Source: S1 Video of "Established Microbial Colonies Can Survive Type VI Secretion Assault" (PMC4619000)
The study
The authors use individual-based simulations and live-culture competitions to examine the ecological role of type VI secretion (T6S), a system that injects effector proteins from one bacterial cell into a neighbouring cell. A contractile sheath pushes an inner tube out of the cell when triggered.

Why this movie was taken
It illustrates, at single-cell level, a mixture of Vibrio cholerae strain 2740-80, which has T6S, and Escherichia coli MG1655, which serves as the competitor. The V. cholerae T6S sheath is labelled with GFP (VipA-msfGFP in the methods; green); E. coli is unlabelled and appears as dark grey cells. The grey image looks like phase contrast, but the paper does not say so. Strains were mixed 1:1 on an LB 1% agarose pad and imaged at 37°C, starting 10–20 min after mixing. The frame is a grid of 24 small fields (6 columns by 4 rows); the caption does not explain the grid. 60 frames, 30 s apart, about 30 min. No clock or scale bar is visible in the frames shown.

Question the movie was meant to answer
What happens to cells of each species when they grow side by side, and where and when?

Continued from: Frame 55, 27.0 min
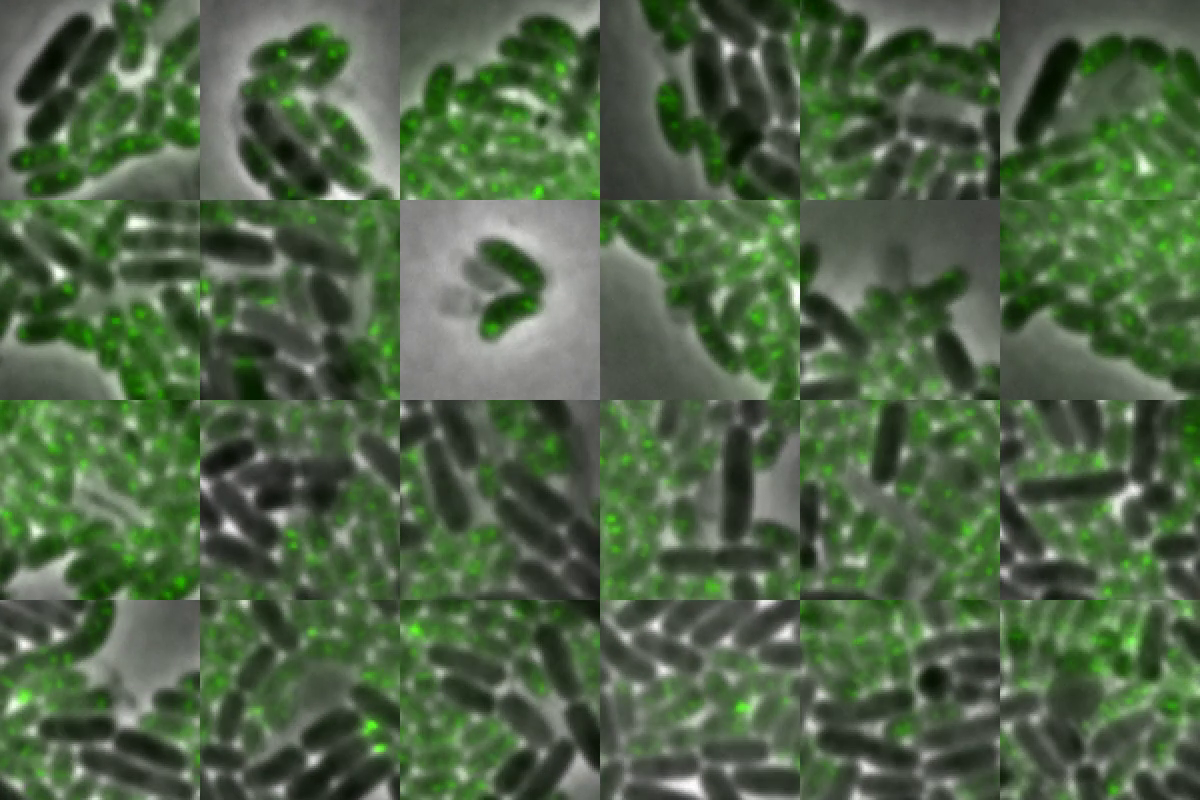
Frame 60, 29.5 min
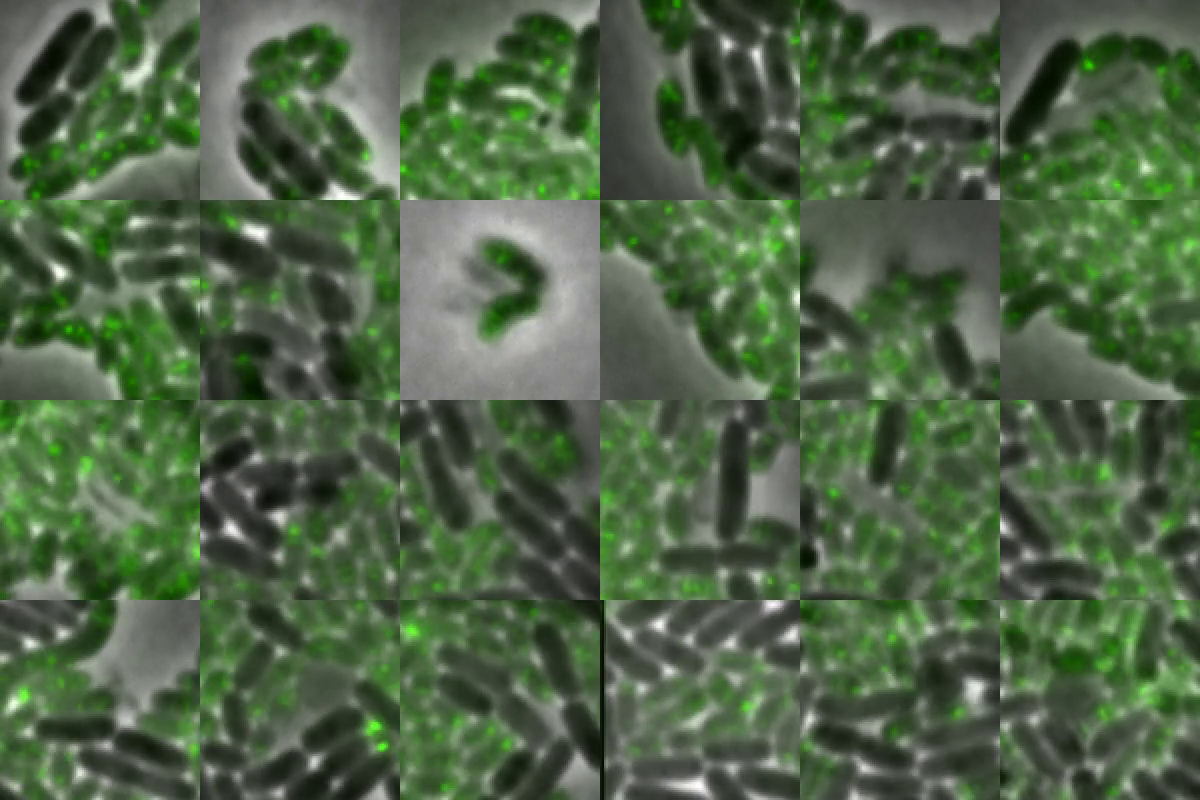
*E. coli* keep dying to the end, and *V. cholerae* take the vacated space within about a minute. A long *E. coli* rod bordered by *V. cholerae* is dense at 27.5 min and a pale, still rod-length ghost at 28.0 min; by 29.5 min intact *V. cholerae* have closed it to a thin seam. Turgor in packed neighbours probably does this, pressing into a cell that can no longer push back.

The near-spherical *E. coli* body finally fails: dense at 28.5 min, it has lost its outline by 29.0 min, leaving a gap and a dark smear, probably displaced neighbours or debris. Its membrane thus held for many minutes after the wall yielded, then gave way abruptly. The earlier rounded pair still has not lysed.

Several bordering *E. coli* and most stacked ones remain dense rods, so contact brings risk, not certain death. I see no *V. cholerae* lysis; further softening of the isolated pair's outlines along with its VipA signal supports defocus, not reduced firing.

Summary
*V. cholerae* kills touching *E. coli* with a contractile injection machine. The VipA sheath assembles, contracts and is recycled; other work shows that its effectors attack membranes and cell wall, and that immunity proteins protect sister cells (PMC3857813). VipA foci are present from 0 min and keep rearranging, consistent with repeated firing.

The first *E. coli* lost its rod shape by 1.0 min and was a ghost by 3.5 min. Deaths then continued along the species border to the end by two main routes. In one, the wall fails: the rod rounds up, or a dense bleb pushes out at one spot, often where it meets *V. cholerae*, while the rod behind it pales. These bodies lyse within half a minute or many minutes later; one near-spherical body grew from a pole at about 10 min and lasted until about 29 min, and others were still dense at the end. In the other route, the rod empties within about 30 s, sometimes leaving a rod-shaped ghost, so much of its wall probably remains. From about 17.5 min *V. cholerae* visibly moved into vacated space, in places within a minute, probably through growth pressure. Many stacked *E. coli* and some bordering ones stayed intact.

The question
*E. coli* next to *V. cholerae* round up, bleb or empty, from 1.0 min until the end, while I saw no *V. cholerae* lysis. Deaths fall on *E. coli* that touch *V. cholerae*, and sisters behind them mostly die later or not at all. The isolated group shows this best (0.0, 8.0 and 15.5 min: two rods, then ghosts between intact *V. cholerae*), as does the open-edge rod that is a ghost at 15.5 min. *V. cholerae* occupies former *E. coli* space by 18–19 min in two fields and again at 28.0–29.5 min.

The movie answers the fate and location clearly, but the cause only partly: no T6S-deficient control is shown and injection is not visible. Every one of the 24 fields contains at least one *E. coli* death, so the fields were probably chosen for killing and cannot give death rates.

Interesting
1. *Wall-breached bodies vary greatly in survival.* Lysis follows rounding by half a minute to about 19 minutes, and some bodies never lyse. Effector dose or mix, the size of the wall hole, or osmotic support from packed neighbours could set the lag; with another T6S attacker, osmoprotectant kept wall-damaged *E. coli* as intact spheroplasts (PMC7274471). I am confident of the variation, not its cause. Test single-effector mutants with membrane-potential and permeability dyes.

2. *Ghosts may briefly shield sisters.* In several stacks the outer *E. coli* dies while inner cells stay dense, and in one a shielded sister divides. Modelling and experiments elsewhere describe such "corpse barriers", which fast lysis removes (PMC7274471); here some gaps close within a minute and others stay open for many. I am fairly sure of the order, unsure of protection. Track survival time against contact history, and compare attackers lacking wall-degrading effectors.

3. *Survivors keep growing, faster at open edges.* Three edge *E. coli* lengthen about 1.5–1.6-fold in 30 min, whereas three others hemmed in by *V. cholerae* lengthen about 1.1–1.4-fold over 20–28 min. Crowding, sublethal hits or poorer nutrient access could explain the difference. My confidence is low with six cells. Compare elongation beside T6S-positive and sheath-mutant *V. cholerae*, and in *E. coli* alone.

